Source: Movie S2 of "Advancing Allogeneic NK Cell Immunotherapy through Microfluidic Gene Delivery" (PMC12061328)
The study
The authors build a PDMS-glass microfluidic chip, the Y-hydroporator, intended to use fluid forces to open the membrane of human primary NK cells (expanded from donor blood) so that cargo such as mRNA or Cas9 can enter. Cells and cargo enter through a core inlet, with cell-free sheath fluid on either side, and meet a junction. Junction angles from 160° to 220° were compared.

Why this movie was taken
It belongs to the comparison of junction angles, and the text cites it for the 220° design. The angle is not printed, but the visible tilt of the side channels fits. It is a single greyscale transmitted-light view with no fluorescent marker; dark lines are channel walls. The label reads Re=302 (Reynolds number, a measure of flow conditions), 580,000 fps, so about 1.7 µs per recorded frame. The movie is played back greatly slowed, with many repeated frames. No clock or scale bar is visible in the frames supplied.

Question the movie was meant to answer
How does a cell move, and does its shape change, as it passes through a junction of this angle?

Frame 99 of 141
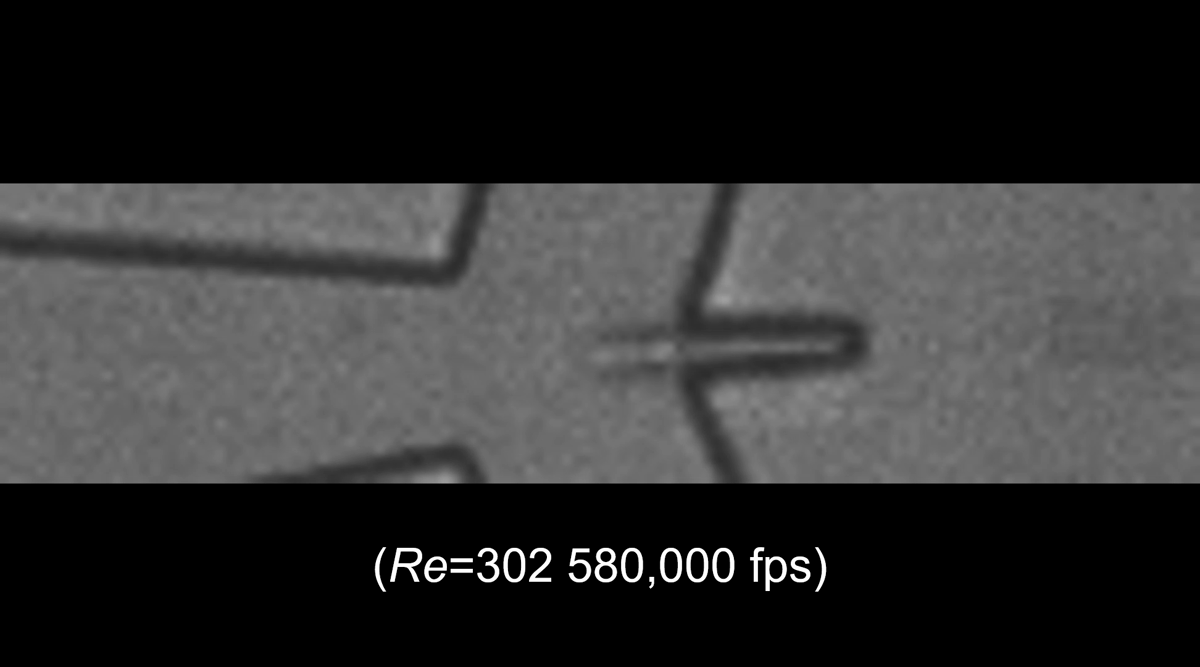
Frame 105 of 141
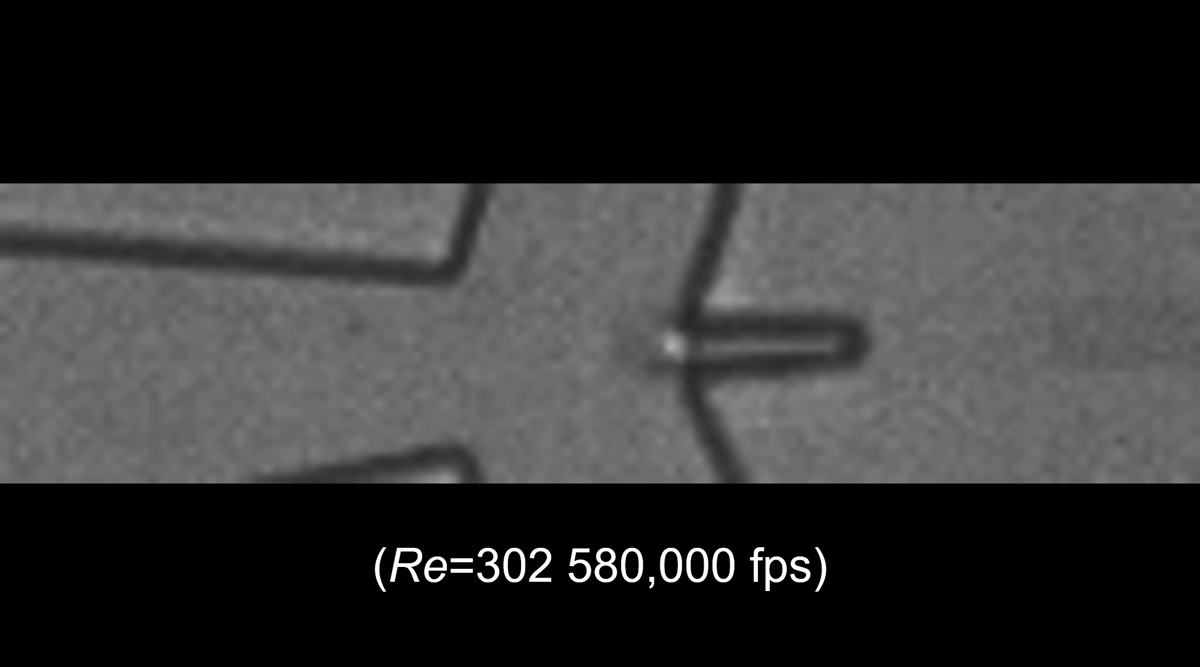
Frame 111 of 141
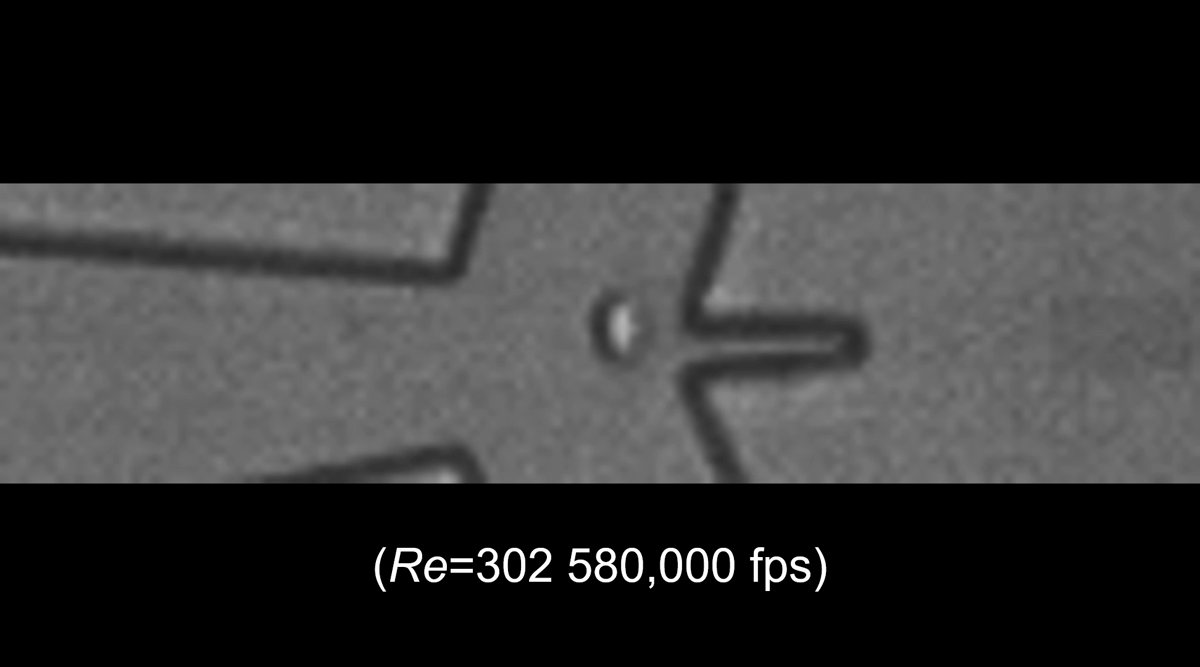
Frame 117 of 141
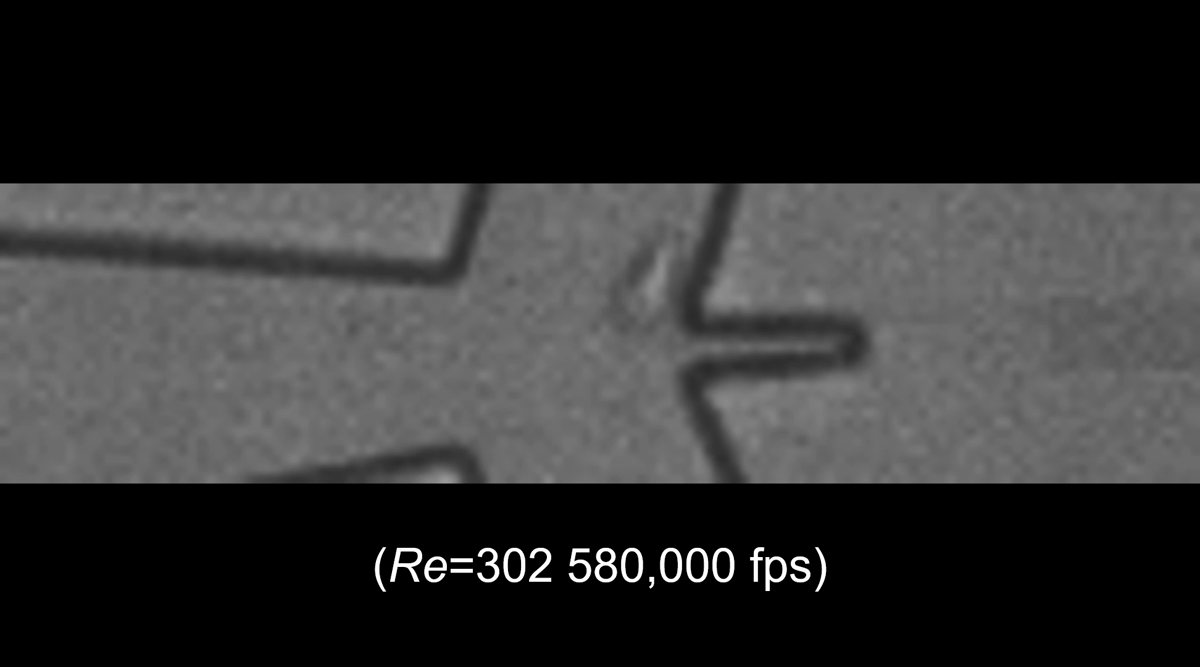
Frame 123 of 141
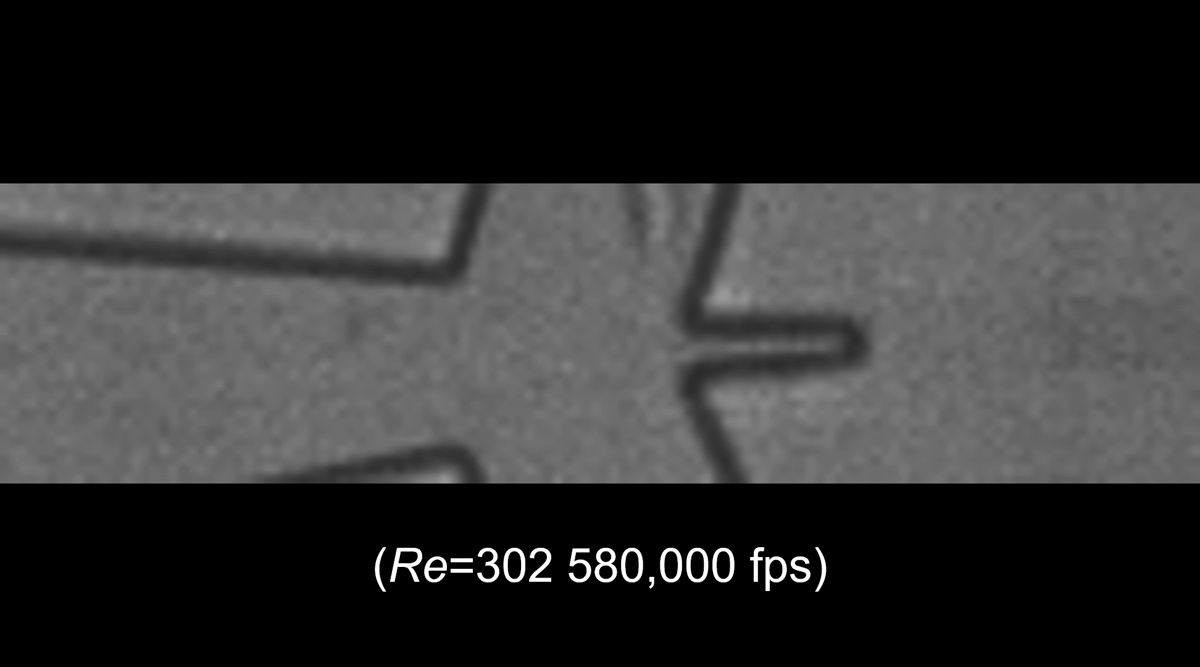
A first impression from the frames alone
The NK cell loops: it backs off at a sizeable fraction of its approach speed, then goes forward again beside the mouth. Seen: between 105 and 111 the rear moves upstream by about half a cell width, and the bright spot by somewhat more. The approach covered about two widths per picture, so the mean return speed is roughly a quarter to a third of approach speed. The turning points are not sampled, so peak return speed could be higher. By 117 the cell is downstream again, close to the opposing wall and off to one side, so its path is a small hook or loop. Known: flow near cavities and crossing junctions can recirculate at these Reynolds numbers. Inference: backflow from the recess, elastic or wall rebound, or a local vortex could each reverse the cell. The second forward step fits a vortex turn, or renewed push by the inlet stream after a rebound. It matters because a repeated pass would load the membrane more than once.

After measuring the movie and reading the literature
Cell backs up once in swirling junction flow
After reaching the wall of the microchannel junction, the one immune cell filmed moves briefly backwards and then forwards again while drifting out sideways, probably because it is carried round by the swirling flow that the authors say the device makes.

What cannot be tested comes first. There is one cell per junction angle, and no beads, tracers, depth view, flow field or channel without the recess. The cause of the motion is therefore inferred.

The motion itself is real, in 1 of 1 cell. Supplemental Movie 2 holds only 13 distinct pictures, and the walls stay still. The NK cell approaches at 122-157 pixels per picture, reaches the wall at 105, is 38 pixels upstream at 111 and 26 pixels forward again at 117, drifting sideways throughout. A second method, limited to open channel and the cell's rows, gives -41 and +27 pixels with noise below 2 pixels, and almost no signal in an empty picture. The rear edge reverses too. No second reversal is resolved before the cell leaves the image.

The first reader left backflow, rebound and a vortex open. Movie 2 alone does not choose between them. Movie 1, at 200°, helps: its one cell swings -34, +34, -34, +36, -31 pixels on successive pictures, with every sign kept in 200 noise trials. A looser tracker was unstable on the later swings, which is why the row-limited one is used. Equal swings do not look like a decaying rebound, and they continue away from the recess mouth. A cell carried along a helix would give this zigzag. I put that at about 80% for the 220° cell, with rebound at 13%. The swing changes sign on every picture, so the true turning rate may be higher than it appears.

The source paper largely gives this explanation. It attributes elongation to 'helical recirculating flows', draws the coil, and prints the 200° zigzag in Fig. 1B without comment; that sequence may be the Movie 1 cell. Fig. S1, with the 180° sequence, could not be opened. Elsewhere, spheres in a simulated cross-slot vortex (PMC10372015) and filmed spheroids (PMC12087746) follow similar paths.

What is left is small. The authors cite Movie 2 for cells leaving 'instead of being trapped in vortices'. This one cell is still turned back once, and moves sideways faster than the 200° cell. That is compatible with brief capture, but entry position can change the number of turns, so nothing can be assigned to angle from two cells. Whether a repeated pass loads the membrane more is untested. Tracking many cells and beads with known entry positions would decide it.

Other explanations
Elastic or wall rebound, then push by the inlet stream: about 13%. For: the single reversal at 220° starts at the wall, and no second one is resolved. Against: in Movie 1 three reversals of equal size (-34, -34, -31 px) do not decay as a rebound should. That is a different cell and angle, so rebound remains possible for this cell.
Backflow out of the recess: about 5%. For: the reversal is in front of the mouth. Against: Movie 1's reversals continue off the mouth. Not excluded for this cell.
Apparent motion from a brightness change, hidden front or wall subtraction: about 2%. Against: rear edge and open-channel position reverse as well.
Splice, repeat or drift: under 1%. Holds identified, walls fixed, and the fresh empty-picture control is near zero.

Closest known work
PMC12061328 (source, opened): same device, helical-flow explanation, zigzag printed for 200°. Left over: that the 220° cell also reverses once.
PMC10372015 (opened, passages; nearest outside paper): simulated rigid sphere in a cross-slot vortex at Re 120 revolves about the outlet axis, with damped oscillation in top view that depends on entry position. Same kind of track; differs in two opposed inlets, lower Re, no cell.
PMC12087746 (opened, passages): stem-cell spheroids filmed on spiral paths in cross-slot outlets at Re 52 and 104. Same kind of path in experiment; larger bodies and channel.
The authors' earlier hydroporator papers were not found by search, so not read; they may show the same motion.

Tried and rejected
Splice or drift: rejected. Bright spot alone moving: rejected. Blob tracker over the open channel: unstable under added noise in Movie 1, and the first tracker also shifted its picture 105 by 14 px under noise; replaced by a row-limited estimate with an empty-picture control. Second reversal at 220°: looked for, not resolved. Movie 1's last step (117->123) is cut by the edge and disagrees between methods, so it is no longer used. Speeds in metres per second and a turning frequency: not claimed, for want of a scale in the movies and because of aliasing. Beads, tracers and recess-free controls: none in the material.

